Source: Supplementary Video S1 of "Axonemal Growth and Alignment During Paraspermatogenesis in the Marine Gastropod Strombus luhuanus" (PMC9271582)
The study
The authors examine how parasperm, the non-fertilizing sperm made alongside fertile eusperm, are built and how they move in this marine snail. A mature parasperm is a large elongated cell filled with globular bodies, with an undulating membrane containing many axonemes along each of its two sides. The authors call the round end, packed with globular bodies, anterior, and the flattened end with a central streak posterior.

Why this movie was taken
To record the motility of mature parasperm. Sperm from the sperm duct, a mixture of parasperm and the smaller, thinner eusperm, were diluted in artificial seawater on a BSA-coated glass slide. Single-panel, unstained differential interference contrast view, untreated cells. Recorded at 200 frames per second; played at real speed from 0 to 5.28 s of the file, then at 0.15 times real speed to 10.00 s. It is not stated whether the slow part repeats earlier footage. No clock is printed. Scale bar 20 µm.

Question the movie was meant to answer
How do the undulating membranes move, and how does this relate to whether and in which direction each parasperm travels?

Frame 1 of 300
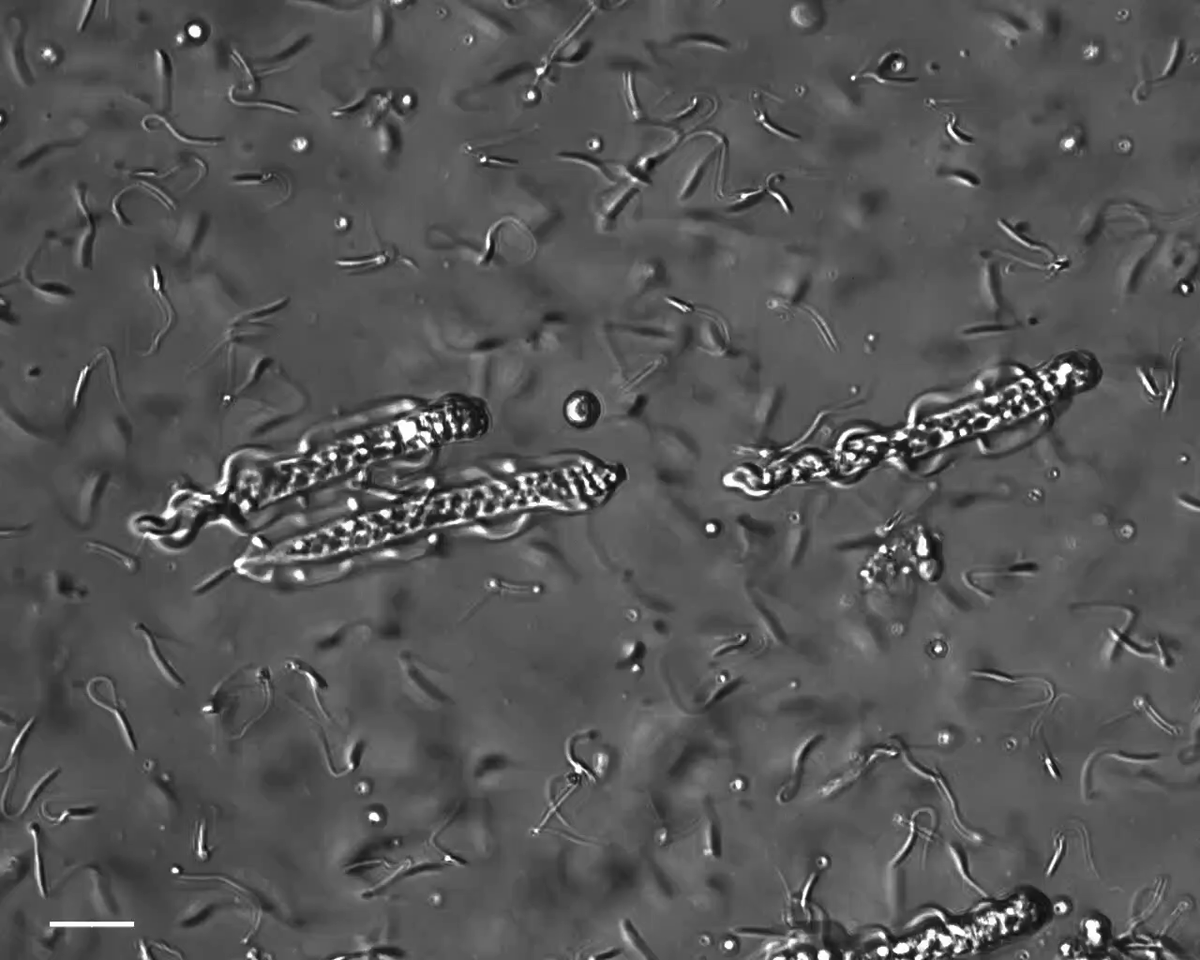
Parasperm are the large swimmers here: non-fertilizing cells, each roughly 90 µm long, that share the sperm duct with the thin, fertile eusperm scattered around them. Globular bodies fill the parasperm's core and give it its beaded texture, and an undulating membrane runs along each side. Each membrane holds many axonemes. In axonemes generally, dynein motors use ATP to slide neighbouring microtubule doublets, and that sliding becomes bending; if many axonemes bend together, the membrane can carry a travelling wave. For a smooth membrane, a wave running toward one end pushes water that way and drives the cell the opposite way. The movie tests this link by letting us compare wave direction, on both sides, with each cell's travel.

Three parasperm lie fully in view and a fourth is cut off by the field edge. Scalloped folds stand out from both flanks, so the membranes are bent into several waves at once. The blunt, granule-packed anterior is clear in two of the complete cells, whose narrower posterior parts are twisted; the third, alongside its neighbour, is straighter. The posterior twist probably reflects membrane bending deforming a thinner, more flexible region, but it could be a fixed shape. One frame cannot show wave direction, or whether any cell is travelling.

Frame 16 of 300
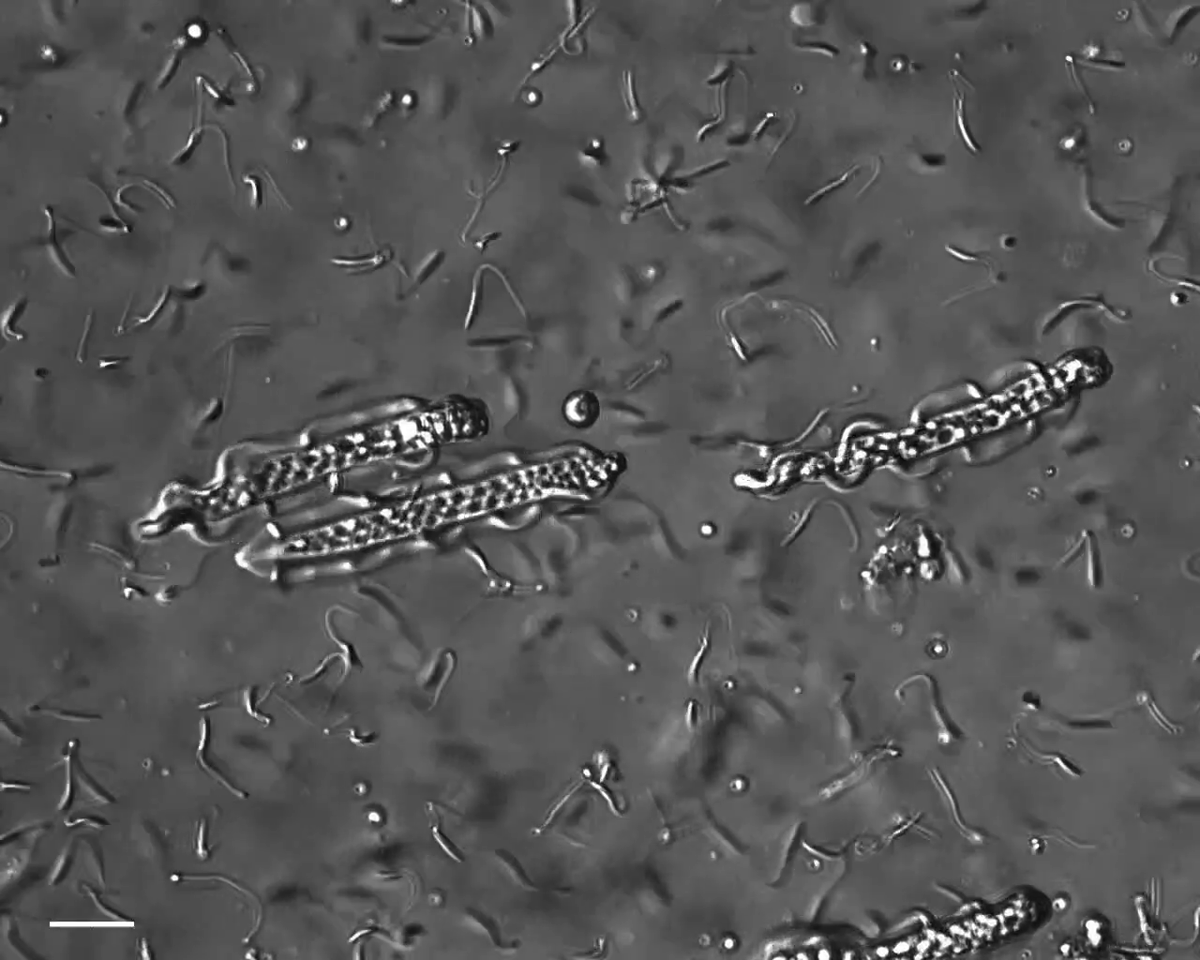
All three complete parasperm run membrane waves toward their posterior ends over this half second, yet only one of them makes clear progress. Between successive views, 1/30 s apart, most folds step about 1–1.5 µm posteriorly, far less than the gap to the next fold, so each can be followed as the same fold. On the straighter stalled cell both flanks do this at roughly 40 µm/s. The isolated parasperm creeps about 3 µm with its blunt anterior leading, as posterior-running waves should drive it, and both its ends shift together, so the whole cell moves rather than stretches. The paired cells stay essentially in place although their waves run the same way. Such waves are therefore not enough for travel: the cells may stick to the slide or hinder each other. The twisted cell also holds one fold fixed about midway along its outer membrane, with moving folds only behind it, so that part is probably held.

The posterior of the twisted cell opens into a broader lobe and then narrows again, so the twist is not a fixed shape, as the first note allowed. Axonemal bending probably deforms this flattened end, while the granule-packed anterior stays nearly straight. Many eusperm change position between views, whereas some flex around a fixed point, probably stuck to the glass.

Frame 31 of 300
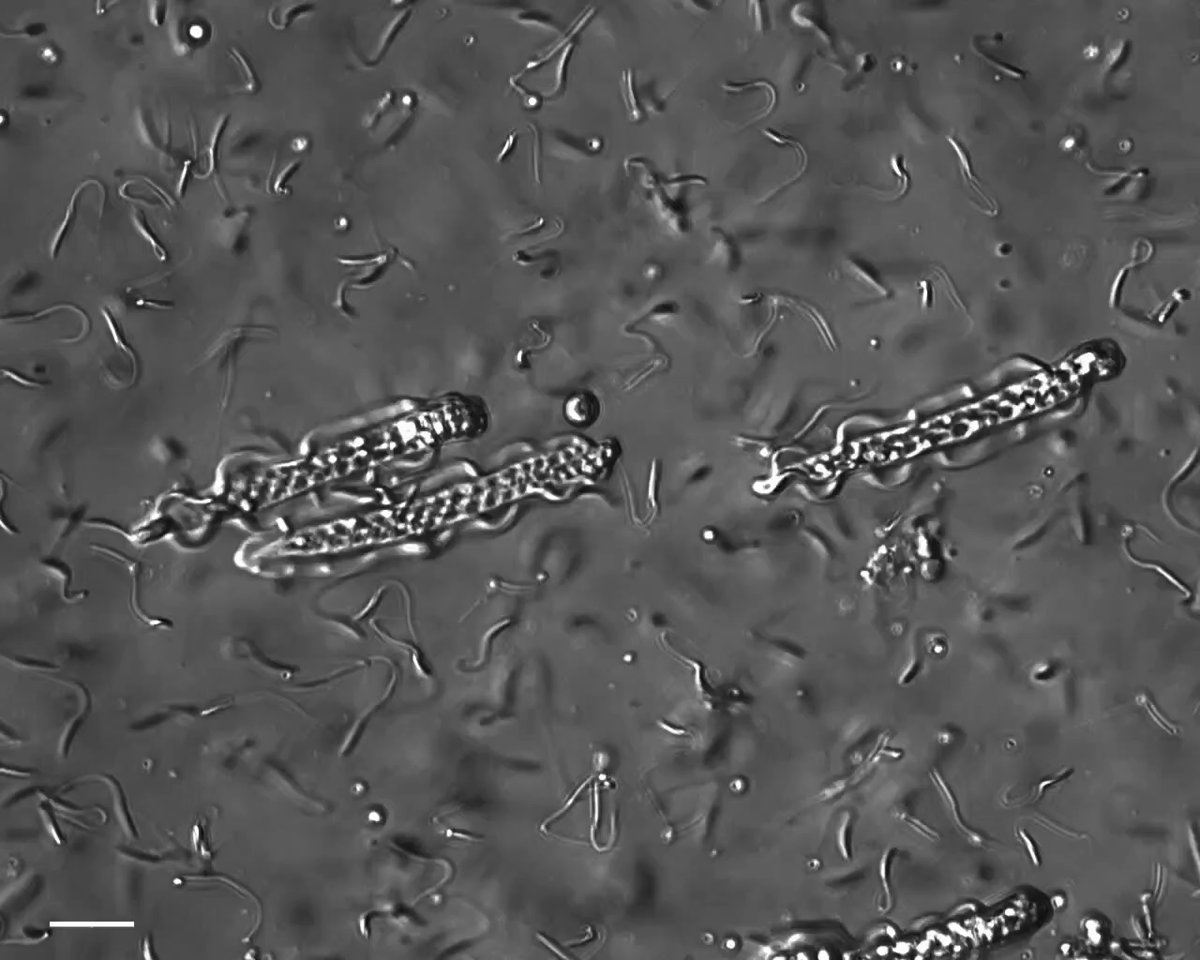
The isolated parasperm keeps gliding with its blunt anterior leading. Both ends advance another 3–4 µm or so in half a second, roughly the earlier pace, while folds on its flanks keep running toward its posterior. Steady progress by the whole cell suggests sustained net thrust from these waves rather than one chance push. Its posterior half, more kinked before, is now straighter up to a small hooked tip, so this region bends as the cell travels.

The twisted member of the pair makes no net progress. Its posterior swells from a narrow twist into a rounded lobe, then narrows again around a gap while its anterior stays put. This second opening and closing suggests a recurring movement, probably bending or rolling of the flattened end. Its neighbour also stays in place, although its anterior tilts slightly toward the twisted cell. Folds on both stalled cells also run posteriorly, at about 30–40 µm/s, where they can be followed from view to view. They therefore beat in the direction that drives the isolated cell forward, so reversed waves do not explain the stall. Adhesion or mutual hindrance remains likelier, and the fold still fixed midway along the twisted cell's outer membrane favours a local hold.

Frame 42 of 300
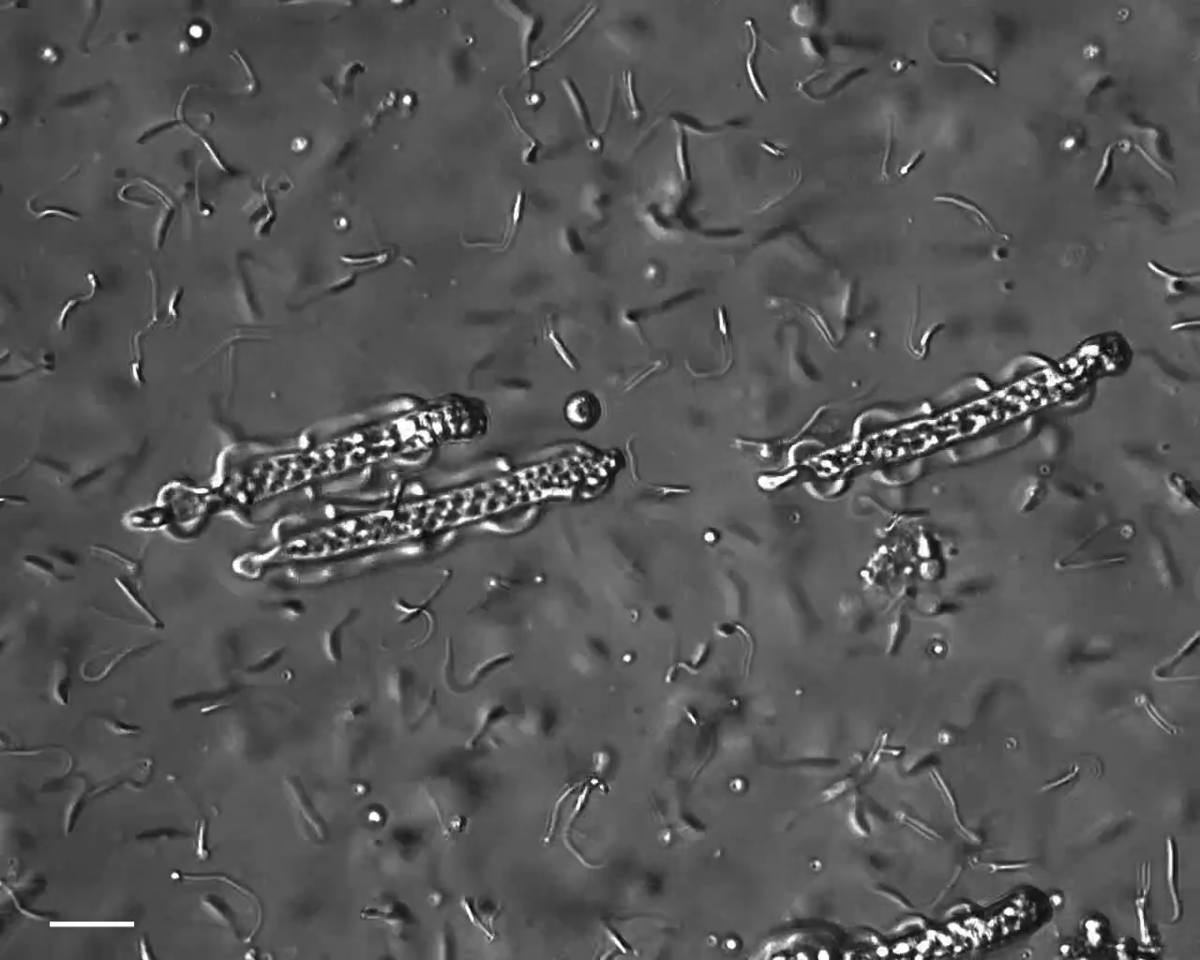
The posterior of the twisted parasperm goes through a third bout of opening and narrowing, while its granule-packed anterior again stays put. The flattened end spreads into a broad rounded lobe, holds it for about 0.15 s, then collapses to a narrow twist with an enclosed gap in under 0.1 s. The recurrence, about every 0.43 s, suggests repeated rolling or bending, probably driven by axonemes in the two membranes. The cell gains no ground, so this motion produces little net thrust or works against an attachment.

The stalled neighbour now pinches its own posterior tip from a rounded fold into a small knob, so posterior deformation is not confined to the twisted cell. The isolated parasperm keeps gliding anterior first, about 2 µm in 0.37 s, past stationary stuck eusperm, which argues against fluid drift. Folds along both its flanks step toward the posterior at roughly 35–45 µm/s relative to the cell, so its membranes push water backward as it moves forward. The stalled neighbour's folds run the same way at a similar speed, so wave direction does not distinguish the travelling cell from the stalled one. Nor does tail bending, since the isolated cell's tip is also reshaped as it travels.

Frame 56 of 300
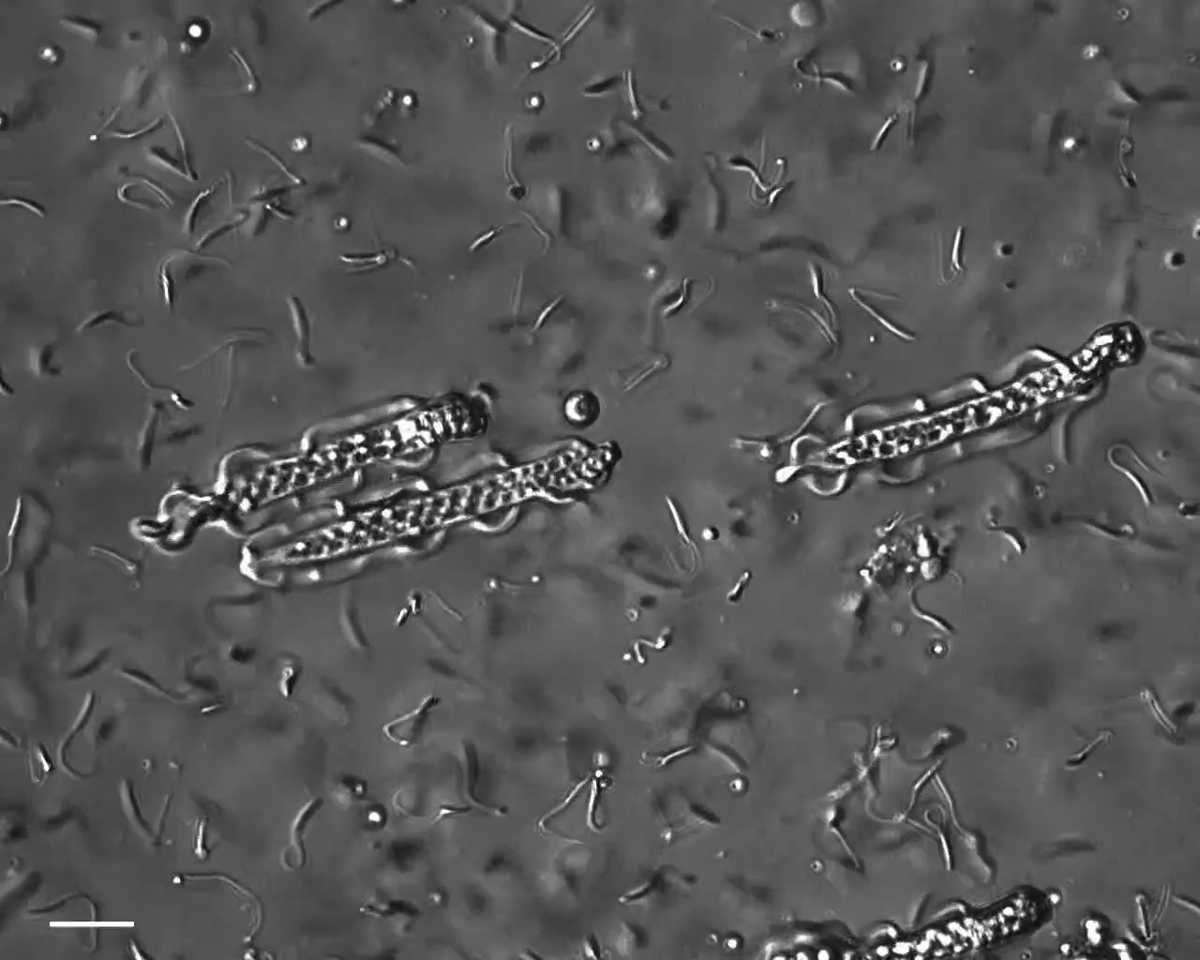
The twisted parasperm completes another posterior cycle without going anywhere. Its flattened end fills out into a rounded lobe, then returns to a narrow twist with a gap, about 0.4–0.5 s after the last one, while its anterior stays put. This return to nearly the same shape fits a rhythmic motion, probably driven by beating axonemes rolling or bending the thin end. The stalled neighbour also reverses its earlier change: the small terminal knob opens into a broader end with membrane spread around it, so the pinch was a passing bend.

The isolated parasperm travels another 3–4 µm anterior first, about 7–8 µm/s, past eusperm fixed in place. Its folds run toward the posterior on both flanks at about 40–45 µm/s relative to the cell, so it advances roughly one-sixth as fast as its waves travel. Its posterior tip, too, goes from a straight rod to a bent, looped shape and back in about 0.4 s. The stalled neighbour's folds also run posteriorly at about 40 µm/s. Similar wave speed and direction in a travelling and a stalled cell make a lack of active movement an unlikely reason for stalling; adhesion or hindrance by the other cell remains possible.

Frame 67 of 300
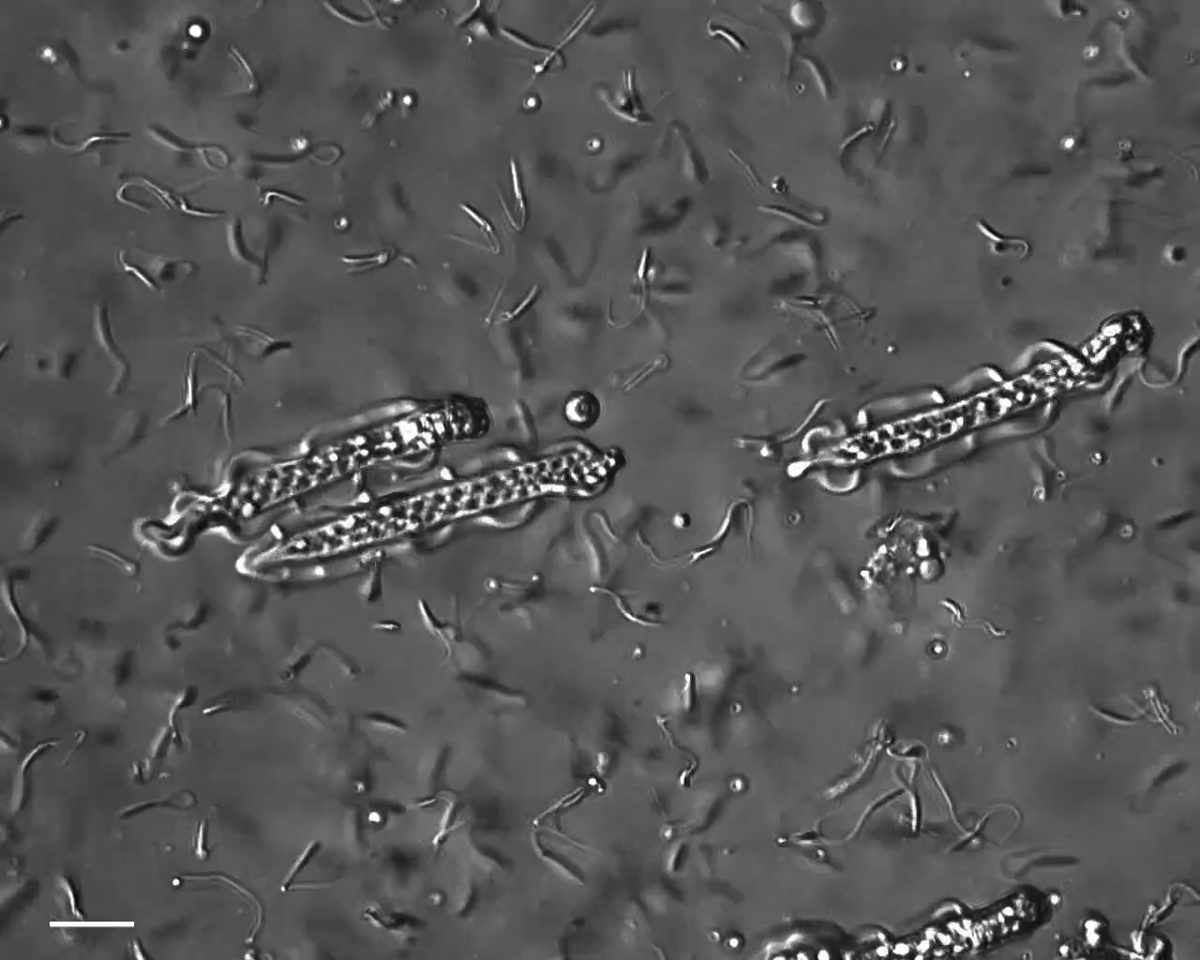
The twisted parasperm runs another posterior cycle, again without travelling. Its flattened end opens into a rounded lobe within about 0.15 s, stays open briefly, then collapses to a narrow twist in under 0.1 s. As it collapses, a new fold appears on the outer membrane about 30 µm ahead of the tip, just behind the fold that stays fixed. The tail cycle is therefore probably set by bends starting in this outer membrane.

The stalled neighbour draws its broad posterior end into a tapered point, which persists. Folds on both its flanks run toward the posterior at roughly 40–50 µm/s, in steps of about 1.5 µm that are far smaller than the fold spacing. Waves in this direction should push the cell anterior first, so the stall more likely reflects attachment or hindrance than opposing thrust.

The isolated parasperm advances another 2–3 µm anterior first, keeping its earlier pace. Its own waves run posteriorly on both flanks at about 40 µm/s relative to the cell, so posterior waves and net thrust persist together through continuing changes in tail shape.

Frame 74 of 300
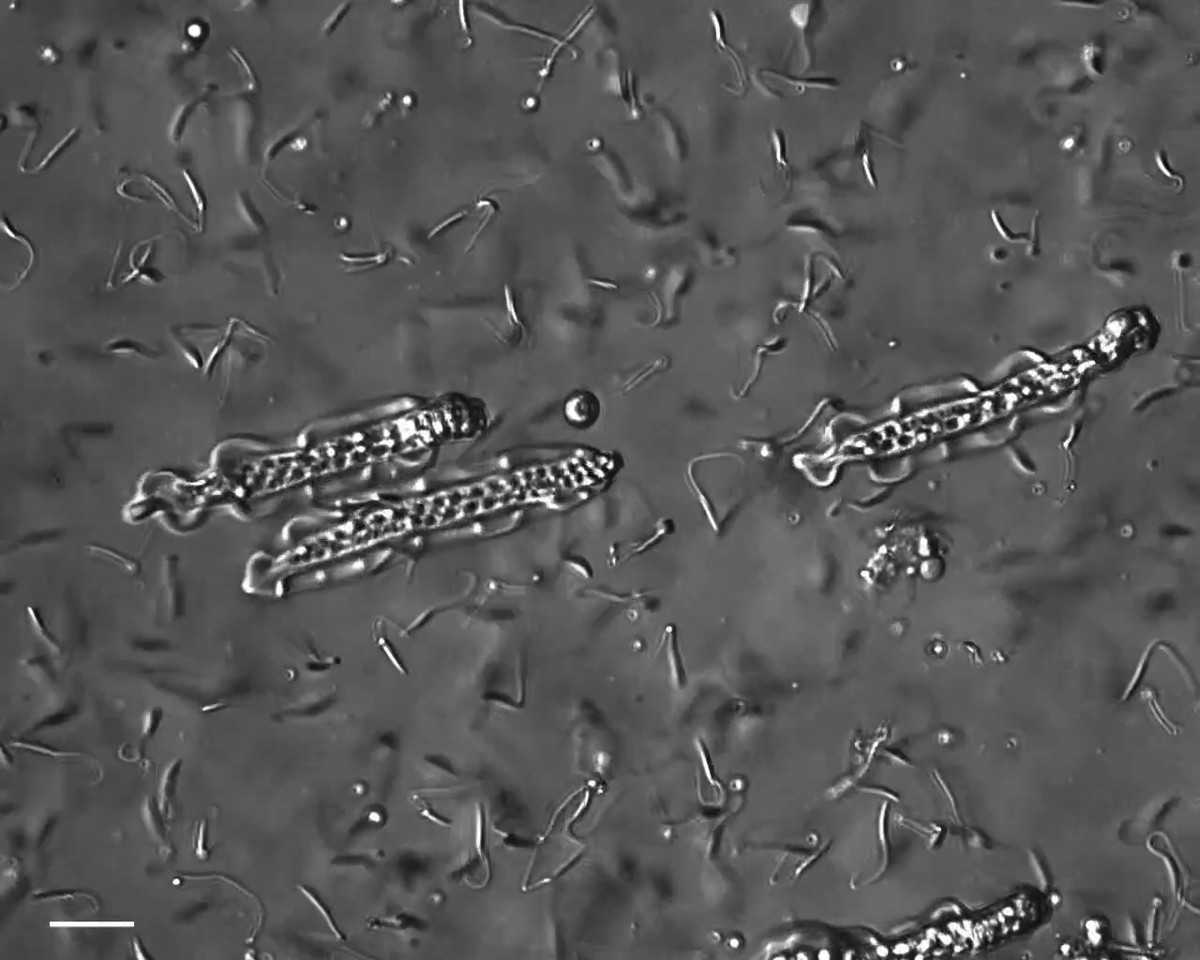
Waves on the stalled neighbour keep running toward its posterior on both flanks. On the flank facing the twisted cell, folds advance about 7 µm in roughly 0.2 s, and on the opposite flank about 10 µm, in small, steady steps well short of the gap to the next fold. As the fold facing the twisted cell reaches the end, the tapered tip broadens into a blunt knob, so this tip shape probably changes as bends arrive and run out. Waves in this direction should push the cell anterior first, yet its anterior does not advance. Matching direction on both sides makes attachment or hindrance likelier than opposing thrust.

The twisted parasperm unrolls its posterior from a looped twist into a longer, waisted end, again around a stationary anterior. The isolated cell gains about another 2 µm anterior first, its pace unchanged while its tip flattens. Its folds also run posteriorly on both flanks, at about 30–40 µm/s relative to the cell.

